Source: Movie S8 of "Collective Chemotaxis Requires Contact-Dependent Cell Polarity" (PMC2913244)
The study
The authors use cephalic neural crest (NC) cells of Xenopus embryos, in culture and in vivo, to study how groups of migrating cells respond to the chemokine Sdf1, and what part cell-cell contacts play.

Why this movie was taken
It is part of the tests of N-cadherin, a cell-cell adhesion molecule. Explants of NC cells are placed on fibronectin in a fixed-bead assay, in which a bead soaked in Sdf1 is held in a line of silicone grease, about 250-500 µm from the explant. Three panels, labelled in the frames: left, control NC cells (no bead label; the text indicates cells without Sdf1); middle, control NC cells pre-treated with control IgG; right, control NC cells pre-treated with NCD2, an antibody that blocks N-cadherin. "Sdf1 Bead" is written at the bottom of the middle and right panels. Transmitted light, no fluorescent marker. The frame interval is not stated for this movie (other fixed-bead movies in the paper: 5 min); the small printed clock and scale bar are not readable.

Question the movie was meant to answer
How do NC cells move in each of the three conditions, and does blocking N-cadherin change their movement relative to the Sdf1 bead?

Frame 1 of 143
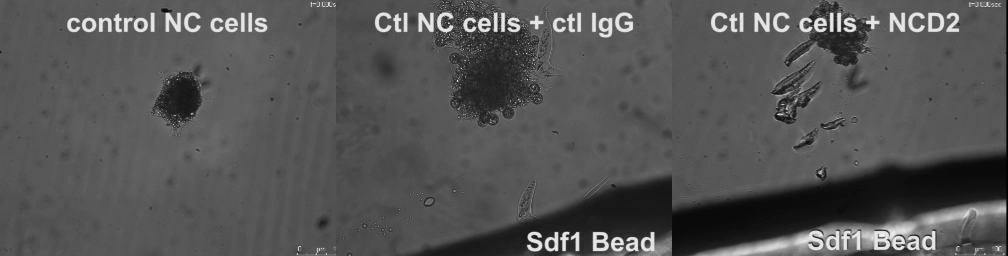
These explants are clusters of Xenopus cephalic neural crest, a population that leaves the dorsal neural tube border and migrates in loose streams. On fibronectin, integrins give the cells traction and Rac-driven lamellipodia pull them outward. N-cadherin holds neighbours in transient contact and, in other work on these cells, contact suppresses protrusions between them (contact inhibition of locomotion), so that free edges become leading edges. Sdf1, sensed through the receptor Cxcr4, is thought to stabilise the protrusions facing its source [PMC11743681]. The experiment asks whether cells can still move toward Sdf1 when NCD2 blocks N-cadherin.

The control explant without Sdf1 is still a compact, opaque, multilayered mass, with little outgrowth onto the substrate. The IgG-treated explant is also cohesive: yolk-granular cells are packed together, rounded cells sit on the rim facing the bead and have not spread, while thin, flattened protrusions already grip the fibronectin on one flank. The NCD2-treated cluster is likewise still packed, with rounded cells at its rim and short protrusions on one flank, so blocking N-cadherin has not made it fall apart. The hard-edged spindles between this cluster and its bead, and beside the grease in IgG, lack the granular bodies of crest cells and are probably scratches or debris on the dish, not cells that have left.

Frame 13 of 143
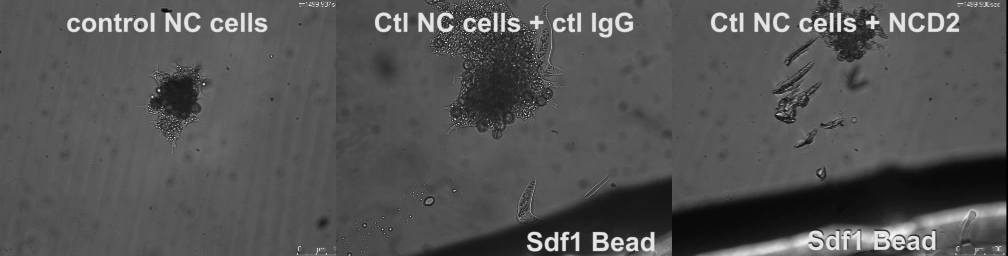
The explants are starting to spread on fibronectin, as integrin adhesions and actin protrusion pull rim cells out from under the multilayered mass. The control and NCD2 clocks read about 1,500 s, so this takes those explants roughly 25 minutes; the IgG panel shows no clock. Without Sdf1, the compact control explant has put out a thin, yolk-granular fan with short spikes, mostly on one side, so outgrowth itself needs no bead. The IgG explant advances as a connected sheet, with pointed protrusions at both bead-facing corners and along its flanks. Rounded cells are carried with the rim, probably not yet attached. Protrusions facing several directions look like spreading, but its opaque core has already shifted about one rounded-cell diameter toward the bead, so a directional component may be beginning.

In NCD2, fine protrusions lengthen on one flank, showing that cells can still grip and extend, while the bead-facing rim keeps its rounded cells and does not advance. The spindle shapes beyond it have not moved or changed outline, as expected of marks on the dish.

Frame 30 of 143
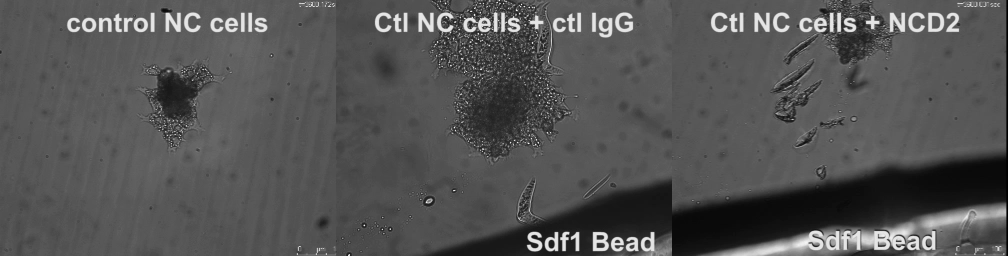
The IgG-treated crest cells are starting to move toward the Sdf1 source while staying connected. The bead-facing edge advances, the opaque core follows by about one more cell diameter, and the left flank gains little after its early outgrowth. Most rounded cells at that front have disappeared as the rim became flattened and spiky. They probably attached and spread, as I expected, although some may have been overtaken by neighbours. The trailing part has thinned toward a flat sheet as cells leave the pile. Cxcr4 signalling stabilising bead-facing protrusions would explain the bias, but the right flank also protrudes, so unequal spreading remains possible.

Without Sdf1, the control explant adds a second spiky fan roughly opposite its first while its core stays put: dispersal without displacement. NCD2-treated cells extend their flank protrusions further, so blocking N-cadherin has not abolished protrusion, but their cluster makes no clear advance and keeps rounded cells at its bead-facing rim.

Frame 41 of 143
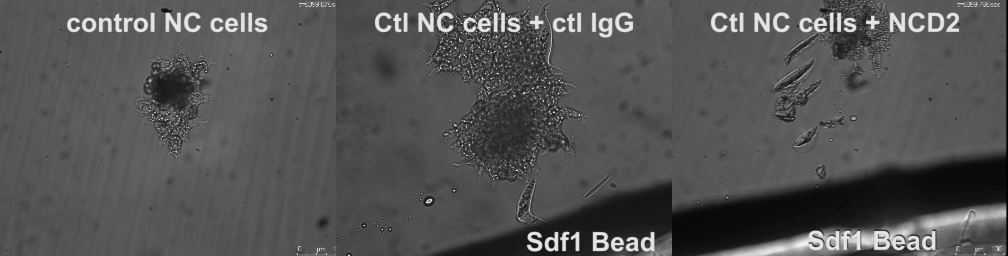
The IgG-treated crest is now translocating as a group toward the Sdf1 source, because its thick core moves along with the leading edge. Spreading alone would thin the pile where it sits, so this weakens the unequal-spreading explanation I left open. The join to the trailing sheet narrows on one flank but does not break, so the cells stay coherent, presumably through contacts that keep renewing. Rim protrusions extend and retract, and several remain on both flanks. The bias is therefore in net advance, not in where protrusions form; Cxcr4 signalling may make bead-facing ones last longer.

Without Sdf1, the larger fan lengthens slightly and loosens into more distinct, rounded cells, while the core slides a short way, less than two cell diameters, in the opposite direction, perhaps pulled by the cells spreading on that side. The NCD2-treated cells spread further at one flank and send an extension toward the bead, a few cell diameters long, beyond the rest of the rim. Their core does not approach the bead. They can grip fibronectin and reach toward the source, then, yet show no collective advance so far.

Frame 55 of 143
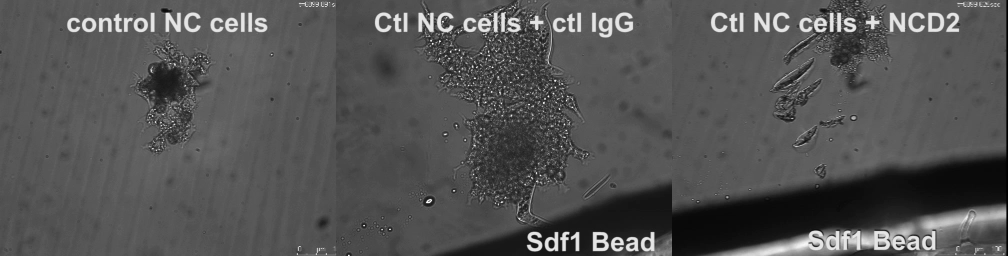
The IgG-treated crest keeps moving toward the Sdf1 source as a group: its thick core advances again, by about two rounded-cell diameters, and its front now crosses a static mark on the dish near the grease. The cells behind follow, so the trailing sheet stays joined to the core while its rear thins and a gap opens in it. This suggests contacts there are loosening or being stretched as cells are drawn forward, without the group breaking. Flank protrusions still come and go, and a few rounded cells are carried at the bead-facing rim, so not all of them had attached as I suggested.

Without Sdf1, the control fan opens into loosely linked cells with gaps between them and its tip makes no further gain, while the core again slides slightly away from it and then settles. This fits dispersal driven by contact inhibition and a tug between the two outgrowths, though retraction could add to it. In NCD2, the extension that reached toward the bead is drawn back. Fine protrusions persist on one flank, but the cluster keeps none of that gain as a clear advance, so its protrusions are not being converted into movement.

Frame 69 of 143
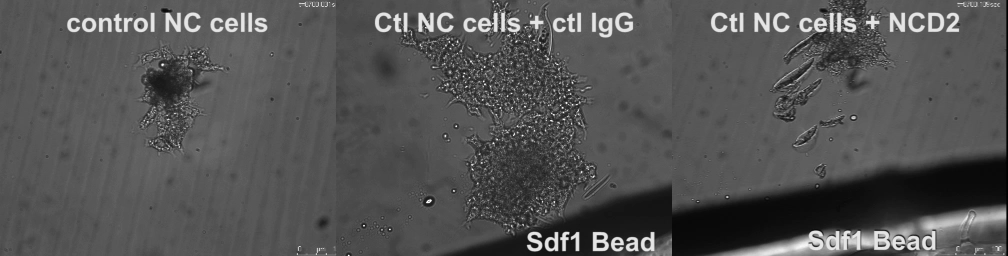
The IgG-treated crest keeps advancing toward the Sdf1 source, but its leading mass is beginning to pull away from the cells behind. Its front overruns the spindle-shaped object and reaches the grease margin, while its core flattens and becomes less opaque, so forward movement now combines with spreading. Behind it, the gap widens into a cleft crossed by thin strands, with a broader join surviving on the flank opposite the opening. Cells bordering the cleft extend pointed protrusions into it, as expected if losing a neighbour frees a cell from contact inhibition. Traction from the front probably strains these contacts, although reduced adhesion could contribute. A large flank protrusion lengthens and then shortens, whereas the front's net gain persists.

Without Sdf1, a control cell extends sideways and is drawn back; the fan remains loose and the core stays put. In NCD2, most rounded rim cells are no longer distinct, perhaps having spread, and fine protrusions persist, yet the cluster still makes no clear approach to the bead.

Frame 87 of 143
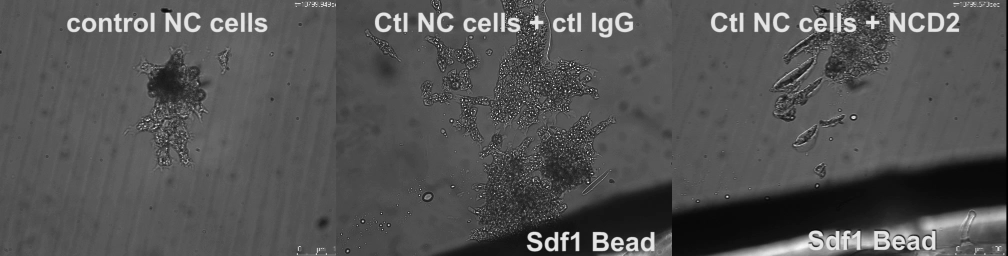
The IgG-treated crest, now against the grease, loses its join to the followers and then splits abruptly. The join on one flank gives way early, leaving a few thin bridges across the cleft, while the leading mass spreads flat against the grease margin. Then, between one image and the next, one part stays at the margin while the other draws back into a dense, thicker clump, and the trailing sheet also breaks up further into islands and chains. The dish itself shifts at that same step, which it does at no other time, and cells far from the grease change together. A physical disturbance, or an interruption in filming, is therefore the likeliest trigger; actomyosin tension would then make strained cells recoil where attachments gave way. This retreat does not cancel the earlier collective advance, and the cleft had opened before it.

Without Sdf1, one control cell detaches from the explant and crawls away from the core. Rounded cells now bulge from the core's rim, and the fan narrows, but the core stays put. The NCD2-treated cluster loosens and broadens, with rounded cells at its edge; it still makes no substantial advance toward the bead.

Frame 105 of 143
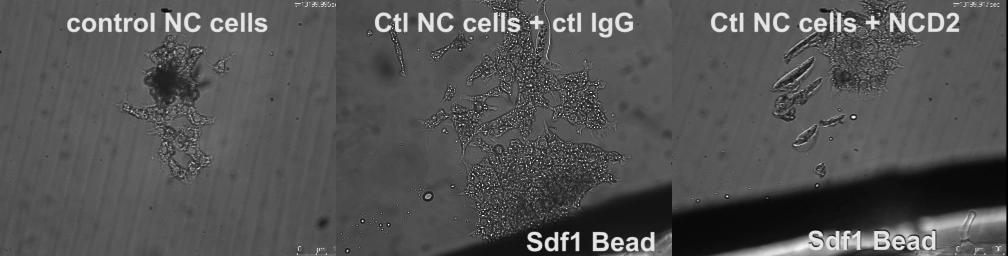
The IgG-treated crest regains coherence at the Sdf1-facing front. The dense clump rejoins its neighbours early, then flattens more gradually until the leading mass forms one broad, spiky-edged sheet against the grease. The recoil was therefore temporary: contacts and fibronectin grip can evidently re-form, as expected if N-cadherin adhesion is transient but renewable. Behind them, trailing cells spread and partly reconnect. They nearly close the cleft by extending protrusions across it, but it reopens, so following is incomplete.

Without Sdf1, the control fan lengthens by about 30 µm and opens into a net of stretched, linked cells while the core stays put. The detached cell remains near the core, so its departure was not sustained.

The NCD2-treated cluster flattens into a still-contiguous sheet with short rim protrusions, and for the first time its bead-facing edge clearly advances, by about 40 µm in roughly 40 minutes. Blocking N-cadherin has therefore neither prevented spreading nor fully separated these cells. The advance is close to what the fan achieves without any Sdf1, so thinning and spreading of the pile explain it at least as well as chemotaxis does.

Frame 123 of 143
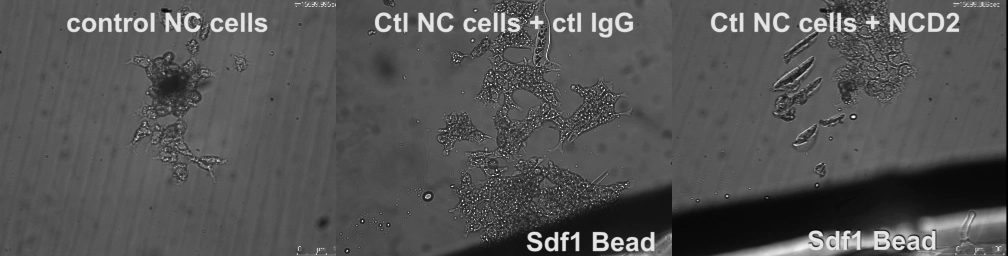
The IgG-treated front sheet stays against the grease near the Sdf1 source, while the followers behind it keep a changing, patchy hold on it. Early on, a bridge of cells spans the cleft near its middle. It soon breaks at the front's edge and the cleft widens on one flank, but on the other flank a few intermediate cells keep the two groups touching or nearly so. The followers thin into a network with large holes and a separate island. Contacts therefore re-form in new places rather than holding in one, perhaps because contact inhibition and tension compete with adhesion once cells are sparse. The front's opaque core disperses into a flatter sheet with small gaps; blocked from advancing, it spreads.

Without Sdf1, the fan breaks into smaller groups and cells also leave the opposite side. The smaller core stays put, so dispersal remains without net direction.

In NCD2, cell outlines become clearer and a dense clump at one corner partly separates, consistent with weakened adhesion. The sheet gains further toward the bead, about 20 µm along most of that edge and more at one corner, and also sideways, so this still resembles spreading more than clear chemotaxis.

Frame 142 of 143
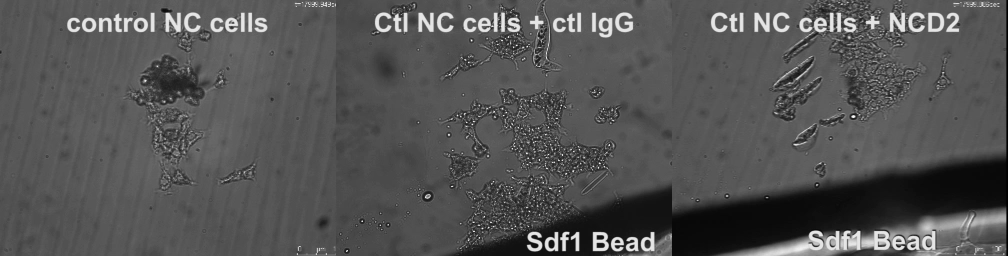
The IgG-treated followers regroup and close on the front cells near the Sdf1 source. Their scattered patches condense into one sheet that moves toward the bead. Midway they form a broad bridge to the front, which breaks soon afterwards, leaving a narrow cleft with protrusions facing across it. The front itself draws in along the grease. Contacts probably renew while traction and contact inhibition keep breaking them; behind the followers, the rearmost cells are left apart.

Without Sdf1, the fan separates from the core, tightens into a column of aligned cells and meets the core's spreading edge again, while a pair of cells breaks off and crawls away. An outlying cell touches another near the core; both shorten and then part, as contact inhibition predicts. The core reshapes with little displacement.

In NCD2, a cell leaves the flank late, sideways rather than toward the bead. The sheet gains another 30 µm or so toward the bead and its dense corner clump is carried along. After five hours its edge has gained about 125 µm and crossed about half the gap to the grease, no more than the fan reached without Sdf1. These cells are motile, but show no collective advance comparable to IgG. One explant per condition, with different starting distances, limits the comparison.

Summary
Xenopus cephalic neural crest cells grip fibronectin and pull outward with protrusions. Cadherin contacts hold neighbours together, while contact inhibition is thought to direct protrusion to free edges and Sdf1 to stabilise those facing its source. The printed clock covers five hours for the control and NCD2 panels only; the IgG panel has no clock and fewer images, so its events are placed by frame (at the assay's usual 5 min per image it would span about 3.8 h and reach the grease after about 1.8 h). The IgG core began shifting early (frame 13), then the group moved core and all toward the bead, by about eight cell diameters, reaching the grease by frame 69. Its link to the followers then failed. Part of the front recoiled in the same step as the dish shifted (frame 87) and re-spread by frame 105. By frame 142 the followers had closed in, though a narrow cleft remained. Without Sdf1, cells formed loose fans and small groups around a core that slid only about 30 µm, mostly between frames 30 and 55. NCD2-treated cells protruded early without advancing, then flattened into a sheet whose bead-facing edge gained about 125 µm, mostly after frame 69.

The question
The movie answers this partly. Control crest without Sdf1 disperses with little net displacement of its core (frames 30, 105, 142). IgG-treated crest advances collectively to the grease (frames 1, 30, 69), consistent with chemotaxis to Sdf1. NCD2-treated crest stays motile but shows no comparable advance: its edge crosses only about half the gap in five hours, about as far as the fan extends without Sdf1, while it also spreads sideways and one cell leaves the flank (frames 69, 105, 142). This supports a need for N-cadherin in efficient collective movement toward Sdf1, but does not exclude slow attraction, because a dense clump is carried beadward with the NCD2 edge. It remains partial because there is one explant per condition, the NCD2 explant is smaller in view, both treated clusters are cut off by the field edge, and the IgG panel has neither clock nor scale bar. The spindle-shaped marks in both treated panels are static features of the dish, not migrating cells.

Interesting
1. IgG-treated front and followers separate, bridge the gap and separate again (frames 69-142). Traction may exceed the strength of renewable contacts, or the grease may stall the front. The cleft opened before the dish shifted, so that disturbance does not explain its start, though it may explain the recoil at frame 87. The separation is certain, the cause is not. Traction-force microscopy with labelled N-cadherin, and a bead without a grease barrier in the path, would distinguish these.

2. IgG-treated followers regroup and move beadward late, while the front is stalled (frames 123-142). They may sense remaining Sdf1 themselves, be drawn by contacts with cells ahead, or be driven by rear actomyosin contraction, described in such clusters [PMC12822358]. Confidence is moderate for the movement, low for the cause. Removing the front cells, mixing in Cxcr4-depleted followers, or relaxing rear contractility would test this.

3. NCD2-treated cells remain largely a contiguous sheet, with clearer outlines (frames 105-142). Antibody block may be incomplete, other adhesion molecules may hold them, or impaired contact inhibition may reduce dispersal; in the authors' invasion assay, explants with blocked N-cadherin overlap one another while controls stay apart. I am fairly sure of the cohesion, unsure why. Antibody dose series, N-cadherin knockdown and two-cell collision assays would help.

